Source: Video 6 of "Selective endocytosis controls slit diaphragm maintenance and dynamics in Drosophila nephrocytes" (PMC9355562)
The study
Drosophila garland cell nephrocytes are podocyte-like cells whose surface carries slit diaphragms, a filtration barrier lying over membrane invaginations called labyrinthine channels. The authors tag slit diaphragm proteins, disturb endocytosis for short periods and examine the slit diaphragms.

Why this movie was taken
It is part of the live imaging of cells with acute silencing of Rab5, a small GTPase of early endosomes that regulates uptake, endosome fusion and cargo sorting. A living larval nephrocyte, dissected and mounted in Schneider's medium with 1% low-melting agarose, is filmed by confocal microscopy after 24 h of Rab5-RNAi expression. Green is nephrin-GFP: GFP at the C-terminus of the fly nephrin (Sns), from the edited endogenous gene, one copy. Single panel; it appears to be a cross section at the cell edge, though the caption does not state the plane. Scale bar 5 µm. The printed clock runs from 00:00 to 00:58, most likely hours:minutes (imaging lasted up to 1 h), but its format is not stated for this movie.

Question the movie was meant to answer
How is nephrin-GFP distributed at and below the cell surface during Rab5 silencing, and does this change over time?

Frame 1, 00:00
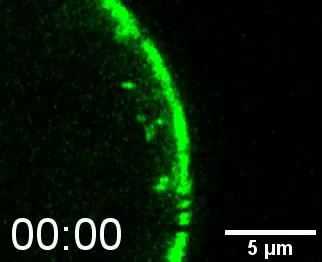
The nephrocyte filters hemolymph through slit diaphragms, which bridge the narrow openings of its labyrinthine channels. Nephrin (Sns) spans these openings together with the Neph1 homologue Kirre, and filtered material is then taken up by endocytosis along the channel membranes. From other work, slit diaphragm proteins are themselves endocytosed and recycled through Rab5 and Rab11 endosomes (PMC8111712), so endocytosis probably also clears nephrin that strays from the channel mouths. The movie asks where nephrin goes after 24 h of Rab5 silencing, and whether it still moves.

At this moment the cell keeps most of its nephrin at the cortex, but not as an even, thin layer. Nephrin forms a dense band along much of the edge, breaks into short segments about 0.7 µm apart farther along, which may be single slit diaphragm strands cut across, and spreads inward in a ragged patch at the other end. Separate nephrin clusters lie roughly 1–2 µm beneath the surface. These could be slit diaphragm protein carried inward along channel membrane, or vesicles stalled without Rab5; one optical section cannot show whether they connect to the surface. The study's unsilenced nephrocyte starts with a thin, nearly unbroken cortex and few spots below it, so these features probably come from Rab5 loss, although that is a comparison of single cells.

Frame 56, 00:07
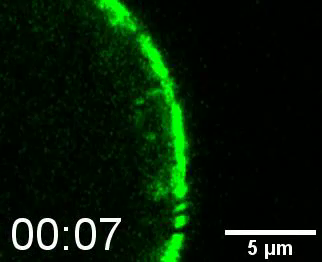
The nephrocyte holds its surface nephrin in place while the pool beneath it keeps rearranging. Over about seven minutes, the two short cortical segments and their gaps keep their order and spacing, about 0.7 µm, as expected if nephrin there is anchored in slit diaphragm complexes. Just below, nephrin clusters change shape, fade and reappear within a minute or so, yet the lowest one stays roughly 1 µm under the cortex, with no steady inward run.

A thin nephrin strand now reaches inward from the cortex for about 1 µm, and one stood at the same place, within about 0.1 µm, at 00:02–00:04. This favours nephrin on channel membrane continuous with the surface for at least this structure, though a tubular endocytic intermediate remains possible. The cortical band is weaker at this root than beside it, but it was already so at 00:00, before a strand was visible, so the strand did not visibly empty it. Small focus shifts could also make the clusters come and go, so their flicker alone doesn't prove trafficking.

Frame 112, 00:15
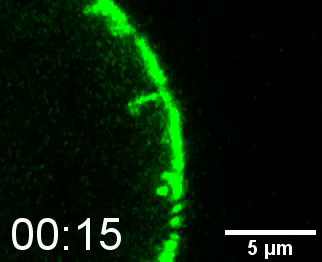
The nephrocyte keeps a nephrin-bearing process rooted at one cortical site while its inner part bends and shifts. The strand reached about 2 µm inward, with a bright bulb at its tip, already at 00:08–00:09. It broke into spots around 00:10–00:11, showed as a hook at 00:12, broke up again by 00:14, then became continuous, almost 2 µm long and hooked at its end. Rather than growing steadily, a flexible tubule is probably swinging through the optical section, so some "separate" clusters noted earlier may be pieces of it. Its repeated return to the same root strengthens the case for nephrin spreading along channel membrane open to the surface, though a long endocytic tubule still fits.

Farther along, the diffuse subcortical nephrin gathers into an inward projection, and by 00:14 a compact spot lies beside it, still under 1 µm from the cortex at 00:15. This could be a vesicle pinching off, since Rab5's best-known work comes after scission, or a tubule cut crosswise; no scission is resolved. The short cortical segments keep their spacing, so surface nephrin remains anchored.

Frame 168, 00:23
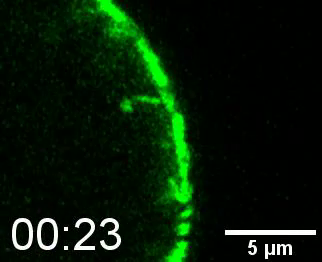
The nephrocyte keeps the nephrin-bearing tubule rooted at the same cortical site, within about 0.1 µm, while its inner end swings. The tubule blurs at 00:16–00:17, returns nearly straight at 00:18 reaching about 2.5 µm inward, then arches and ends in a bulb roughly 2 µm deep by 00:23. A flexible membrane tubule moving through the section fits this better than steady growth; the bulb may be a swollen or curled tip, and nothing is seen to detach from it.

The compact spot I considered a possible budding vesicle sits about 1.3 µm below the cortex at 00:17, but at 00:18–00:20 a short stalk joins it to the surface; it stands apart again at 00:21 and is gone by 00:23. It was therefore probably the tip of a second tubule, which weakens the pinching-off reading, though its final loss could be inward movement or drift out of plane. Cortical nephrin around the first tubule's root stays about as weak as it has been from the start, roughly two thirds to three quarters of the neighbouring band, so this tubule seems to sit in a lasting nephrin-poor stretch rather than to drain it. The short segments keep their order.

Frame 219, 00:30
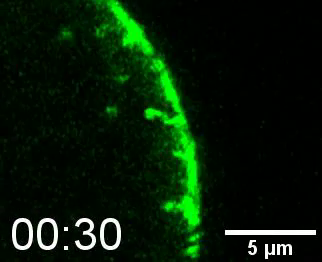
The nephrocyte now carries nephrin inward on at least three membrane processes rooted along this stretch of cortex, so the first tubule is not a lone oddity. That tubule holds its root while its inner part arches, straightens to about 2.5 µm at 00:27, then buckles and ends near 2 µm at 00:30, with its bulb still attached. Its length therefore fluctuates without net growth. A short spur, under 1 µm, persists farther along from about 00:26. Beside the gapped segments, a spot stands apart at 00:26–00:28 but is joined by a stalk at 00:30, again arguing against completed scission there.

Faint nephrin spots also appear 2–4 µm deep, first beyond the tubule's tip, dimly at 00:25 and clearly at 00:26, with several by 00:30. They could be endocytic vesicles or cross-cut deeper tubules; the cell is drifting, so new ones may simply enter focus. Cortical nephrin at the tubule's root stays in its usual weak range, with no sign that it drains as the tubule lengthens.

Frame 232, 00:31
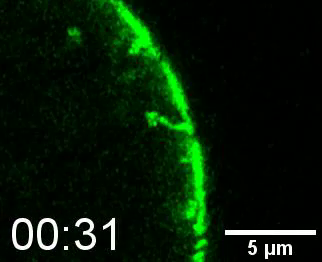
The nephrocyte keeps its main nephrin tubule rooted at the same cortical site while the inner end reshapes within about a minute. The tubule straightens, arches with its tip curled over, then shows a lumpy tip just over 2 µm deep, nearly separated from its stalk by a faint neck. The neck could be a thin or out-of-plane stretch of membrane, or the start of fission; the tip would have to move away independently to show release.

Near the gapped segments, the stalked spot fades into a haze, leaving nephrin close beneath the cortex, so that process has either folded back or left the section. The deep spot beyond the main tubule's tip lasts into 00:31 before vanishing, while another brightens about 3 µm deep near the ragged cortex; neither shows a visible run or fusion. Beside the tubule's root the long-standing weak stretch of cortex narrows to a small gap, a change within its earlier range. Because the cell also shifts about 0.4 µm, a focus change could explain these losses and gains. The short cortical segments keep their order, so surface nephrin still looks anchored.

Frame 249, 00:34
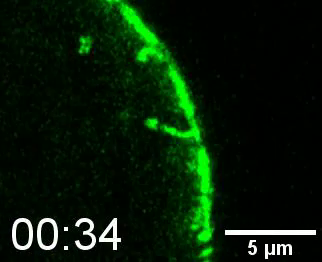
The nephrocyte keeps its main nephrin tubule attached as the tip curls and uncurls. The narrow neck I raised as possible early fission fills in at 00:32; the tubule then straightens with a hooked tip at 00:33, arches, and by 00:34 ends in a bulb about 2.4 µm from its root, again with a small gap. Since the same break has already closed once, this gap is more likely a stretch bending out of the section than scission.

Nearer the ragged end of the cortex, the subcortical patch now resolves into a short hooked process, probably another tubule, while the small spur shrinks to a dot and is gone by 00:33.

Almost 3 µm deep, a nephrin cluster parts into two spots about 0.6 µm apart at 00:32–00:33, then draws together by 00:34 without moving outward or inward. These could be vesicles touching without merging, as Rab5 loss would predict, or two cuts through one looped tubule. Most of the structures' shared shift is cell drift.

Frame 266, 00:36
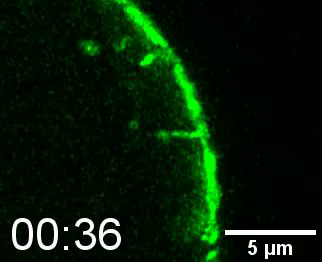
The nephrocyte keeps its main nephrin tubule intact. The gap behind the bulb closes within about a minute, as the tip curls back, and the tubule is a continuous stalk by 00:35. This second closure further favours bending out of the section over scission. By 00:36 the tubule is nearly straight, about 2.4 µm long with a dimmer tip, so again it shows no net growth. A spur of about 0.5 µm reappears from the cortex nearby at 00:35 and is lost by 00:36, probably a short tubule leaving the plane.

Nearer the ragged cortex, the hooked process loses its arch and leaves a short rod joined to the surface only by haze, so its root has probably left the plane. The deep paired cluster becomes a C and then an uneven ring. That could be nephrin in the membrane of an enlarged vesicle, or a looped tubule; it doesn't prove that the two spots fused. A fainter curved profile lies between ring and rod, and a spot returns beyond the main tip, neither with a traceable origin.

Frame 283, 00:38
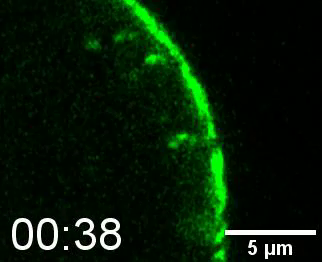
The nephrocyte's main nephrin tubule buckles and re-extends on a fixed root within about two minutes, still without net growth. Its tip curls at 00:37, the stalk kinks into a zigzag reaching about 2.1 µm, and by early 00:38 it is nearly straight at about 2.5 µm with the tip folded back. A slack, flexible membrane tubule pushed about by the cytoplasm or cytoskeleton would do this, though the force is not visible.

Later in 00:38 the tubule appears as inner fragments with only haze toward the root, and nephrin is missing from the cortex there. Scission at the base is possible, but the cell has shifted about 0.4 µm and a cortical gap near the rod has filled in, so a new plane is likelier. The cortex at this root has been weak since 00:00, and now looks a little weaker still.

The deep ring fades, nearly vanishes, then returns as a small irregular cluster, so an enlarged vesicle remains unproven.

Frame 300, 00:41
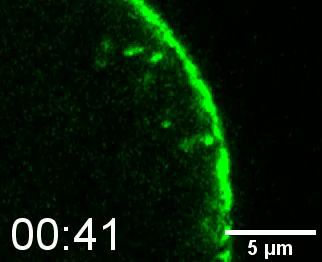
The nephrocyte's main nephrin tubule is back on its old root, so it was not cut at the base. It rejoins the cortex at 00:39, blurs at 00:40, then returns with a bright base and dim inner end reaching about 2 µm. Cortical nephrin at the root dips lowest at 00:39 and is back at its usual weak level by 00:40–00:41, so the gap there was brief and a shift of plane fits better than lasting local loss.

A compact nephrin spot appears beyond the tip at 00:39 and stays 2.5–3 µm deep through 00:41. It could be a released vesicle, stalled without Rab5, or another bend of the tubule; no release was visible.

Nearer the ragged cortex, the faint curved profile sharpens into a rod about 1 µm long, fades and returns, roughly end to end with the earlier rod. These are probably two stretches of one tubule weaving through the section. The deep cluster parts into two spots at 00:39, closes up, parts again, then fades into a loose oval. Its repeated splitting argues against lasting fusion and favours a looped tubule, though two vesicles side by side remain possible.

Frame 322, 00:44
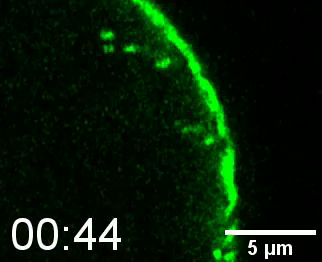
The nephrocyte's main nephrin tubule again breaks up and rejoins on a fixed root. Late in 00:41 it shows as a basal spot and a separate inner rod, blurs at 00:42, then by late 00:43 is a continuous stalk with a bulb about 1.7 µm deep. By 00:44 only the basal spot and a faint inner stretch remain. Such quick, reversible joining suits a tubule weaving through the section better than repeated scission and fusion. The spot beyond its tip flickers, dims and is lost by late 00:43 without any visible run, so its identity stays open.

Nearer the ragged cortex, the two rods lengthen and shorten but never visibly join, so my single-tubule reading remains unproven. The deep cluster fades, then sharpens into two levels about 0.7 µm apart, again without lasting fusion.

Beside the gapped segments, a nephrin spot is clear from 00:42 and persists about 0.6 µm inside the cortex, close to the edge of the field. Since an earlier spot nearby gained a stalk, this one may also be a tubule cut crosswise, though a vesicle is possible.

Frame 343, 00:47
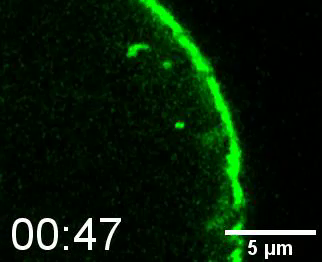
The nephrocyte's main nephrin tubule is again only partly in the section. An inner rod with haze toward the root shows late in 00:44; by 00:45 only a stub remains at the old root, and by 00:47 that is haze. Over the same minutes the cortex at the root, weak since the start of the movie, begins to fill in. A new plane would explain both changes at once; nephrin returning to the surface would too, but no movement along the tubule shows it. A compact spot appears at 00:46 and brightens while staying about 2.7 µm deep. Probably it is the tubule's far end cut crosswise, since the middle has dropped out and returned before. A vesicle released and stalled without Rab5 remains possible, but no departure was seen.

Nearer the ragged cortex, the inner rod curves into a hook while the outer one turns and shrinks to a spot. A very faint strand seems to run from the inner rod toward the cortex at 00:44 and 00:46, so it may have its own root, weakening my single-tubule reading. The deep pair fades out, and the spot beside the gapped segments slips to the edge of the field, where it can't be followed. A narrow cortical nephrin gap is distinct from 00:45 and lasts through 00:47.

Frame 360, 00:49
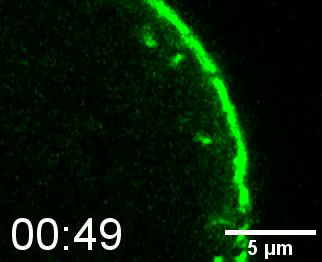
The nephrocyte's main nephrin tubule partly returns to the section, while the compact spot at its far end disappears. That spot dims late in 00:47 as a faint strand reappears from the root; in 00:48 a weak trail lies between the spot's former position and the root, and by 00:49 a short rod remains about 1.3–2.3 µm deep. This favours the spot having been the tubule's tip rather than a released vesicle, though the link was never fully resolved.

Nearer the ragged cortex, the inner hook opens into a rod about 1.6 µm long, closes into a loop, then shrinks, all within two minutes. A membrane tubule curling through the plane explains this more easily than an enlarged vesicle forming and collapsing. The outer spot fades and returns as a short rod pointing toward the cortex, its root unseen.

Beside the gapped segments, faint spots give way to a thin curved strand, probably another tubule. The narrow cortical gap shifts with the drifting cell and persists, so surface nephrin stays anchored around it.

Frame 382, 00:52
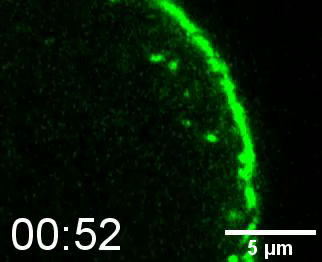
The nephrocyte's main nephrin tubule remains only partly in the section. Its rod shrinks to a compact spot by 00:50, and that spot stays about 1.5–2 µm below the cortex through 00:52. Haze between spot and cortex in late 00:50 and 00:51 fits a stalk just outside the plane, so the spot is probably the tubule cut crosswise. A fainter spot about 1.5 µm beyond it vanishes and returns without any visible run, so it could be a farther bend or a stationary vesicle.

Nearer the ragged cortex, the two rods change shape and come to lie about 1 µm apart, roughly half their earlier spacing, yet never visibly join. Beside the gapped segments, the curved strand gives way to a spot about 1 µm deep, which then dims, again consistent with a tubule turning end-on.

The narrow cortical gap deepens and narrows from minute to minute but never leaves its place on the cortex, staying there within about 0.1 µm while the cell drifts. It is therefore probably a real nephrin-poor spot between anchored stretches, with focus changing how open it looks.

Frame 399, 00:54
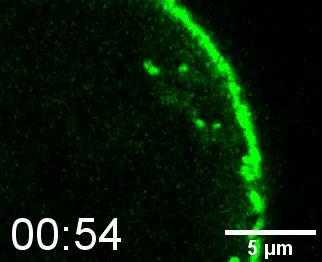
The nephrocyte's main nephrin tubule probably still weaves through the section, now visible as a chain of fragments. Its compact spot lengthens and arches in 00:53. Early in 00:54 it gives way to a row of three spots running obliquely inward, and then two remain about 1 µm apart, roughly 1.6 and 2.5 µm below the cortex. The inner one brightens near the faint deeper spot, which I now favour as a farther bend of this tubule over a stationary vesicle. Fission into vesicles could also make beads, but they don't disperse, and the root is out of view.

Nearer the ragged cortex, the two rods separate again to about 1.7 µm, the inner one shifting deeper, so their approach did not lead to joining. The surface between them and the main tubule starts to lose nephrin at one site, either locally or because a nephrin-poor patch enters the section.

Between the main tubule and the gapped segments, thickened cortical nephrin opens into a small loop with a dark centre, still touching the surface. This could be a short folded tubule or channel; a vesicle docked there is less likely but possible. The spot beside the gapped segments disappears.

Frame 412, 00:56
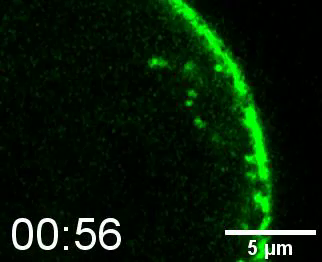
The nephrocyte's main nephrin tubule remains fragmented, and its pieces now form a longer chain running roughly parallel to the cortex. The two spots dim at 00:55, and three weak spots lie along an oblique line early in 00:56. By late 00:56 a row of spots spans nearly 3 µm, about 2–3 µm deep, reaching toward the outer of the two rods near the ragged cortex. One long tubule weaving through the plane would explain this. But several vesicles stalled without Rab5 would look similar, and neither a root nor a link to the rods is visible.

The cortical loop opens into two separate spurs of about 0.5 µm. It was therefore probably two short tubules side by side, which weakens the docked-vesicle reading. Beside the gapped segments, a short oblique strand appears at 00:55 and fades within about a minute.

Cortical nephrin between the ragged end and these spurs is now down by about a third at one fixed site compared with 00:50, while the earlier narrow gap nearby has nearly filled. Loss at one place and gain beside it suit patchy nephrin moving through the section as the cell drifts, so local loss remains unproven.

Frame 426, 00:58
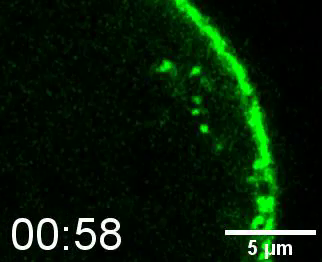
The nephrocyte ends the movie with its deep nephrin fragments holding nearly the same arrangement. The middle two spots of the chain fade through 00:57, almost vanish, then return at 00:58 with similar spacing, shifted along with the whole cell. Leaving and re-entering the focal plane explains this better than fusion and new budding. It doesn't separate one tubule from several stationary vesicles, so my single-tubule reading of this chain remains unproven.

Nearer the ragged cortex, the inner rod contracts into a compact spot and then regains a short tail, as a tubule turning end-on would. Beside the gapped segments, a nephrin spot about 0.5 µm inside the cortex at 00:57 becomes an oblique strand that meets the surface by 00:58, framing a small dark space. This again favours nephrin on membrane open to the surface.

Over the hour, most nephrin stays cortical while inward processes keep rearranging, without visible net clearance or completed scission. The study's unsilenced nephrocyte shows no such long rooted strands, and other groups find slit diaphragm protein inside nephrocytes after Rab5 silencing (PMC8710305, PMC8111712), so Rab5 loss is the likely cause, though each condition here is one cell.

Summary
The nephrocyte filters hemolymph through slit diaphragms across its channel openings, while endocytosis takes up filtered material and probably also clears stray nephrin. After 24 h of Rab5 silencing, this cell keeps most nephrin at the cortex, with separate clusters 1–2 µm beneath it at 00:00. A thin strand reaches inward at 00:02–00:04 and again by 00:07. From 00:08 to 00:44 the main strand bends, curls, breaks up and rejoins on one cortical root, reaching about 2–2.5 µm without steady growth. Other processes are rooted nearby at 00:30. Several apparent breaks close again (00:32–00:39), so a flexible tubule weaving through the section fits better than scission. The cortex at the root is weak from 00:00 and fills in only from about 00:44, as the tubule leaves the section. Deeper fragments appear from about 00:25, and a chain of spots 2–3 µm deep persists from 00:56 to 00:58 without a visible root. Short cortical segments keep their order and 0.7 µm spacing early on, suggesting anchored nephrin. The cell drifts about 4 µm over the movie, so some gains and losses must reflect changing focus.

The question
Largely answered for where nephrin goes, less for how. During Rab5 silencing, nephrin is mainly cortical, but it also lies on inward processes and in deeper spots. The study's unsilenced cell has a thin, even cortex for most of its hour and several times fewer spots at this depth (about 1–5 per 100 µm², against 11–21 here), so the inward nephrin is probably due to Rab5 loss; this compares one cell with one cell, at display settings that may differ. The rooted processes at 00:30, and the strand meeting the surface at 00:58, favour nephrin on membrane continuous with the surface, probably labyrinthine channels. In other work, Rab5 silencing leaves slit diaphragm protein inside nephrocytes and fewer slit diaphragms at the cortex, and loss of the uptake receptor Cubilin2 puts slit diaphragms on elongated channels open to the outside (PMC8710305). The distribution changes from minute to minute, as 00:38 and 00:49 illustrate, but there is no clear net clearance, inward accumulation or progressive opening of cortical gaps in this section. Gaps also widened late in the unsilenced cell, as its outline blurred, so gaps alone are weak evidence. One section cannot show whether the deep spots at 00:58 are vesicles or cross-cut tubules, or whether these tubules carry slit diaphragms.

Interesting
1. The main tubule moves on a root that stays within about 0.1 µm of one cortical site from 00:02 to 00:30, without net growth. The root may be a channel mouth, with the cytoskeleton or cytoplasm pushing the slack inner part. I am fairly sure of the rooted movement, unsure of the force. Test: fast volume imaging with a membrane marker, with and without acute actin or microtubule disruption.

2. Deep nephrin spots fade and return in similar positions (00:56–00:58). They could be one looping tubule or stationary vesicles that cannot fuse without Rab5. I slightly favour a tubule, at low confidence. Test: add a membrane-impermeant tracer on ice, which labels only surface-connected membrane, then use correlative electron microscopy.

3. The tubule is rooted in a nephrin-poor stretch of cortex that was there before a strand was visible at 00:02. Surface nephrin may have slid inward there before filming, or the channel mouth may simply lie just outside the plane. Confidence is low. Test: photoconvert cortical nephrin beside a root and see whether it enters the tubule, in silenced and control cells.

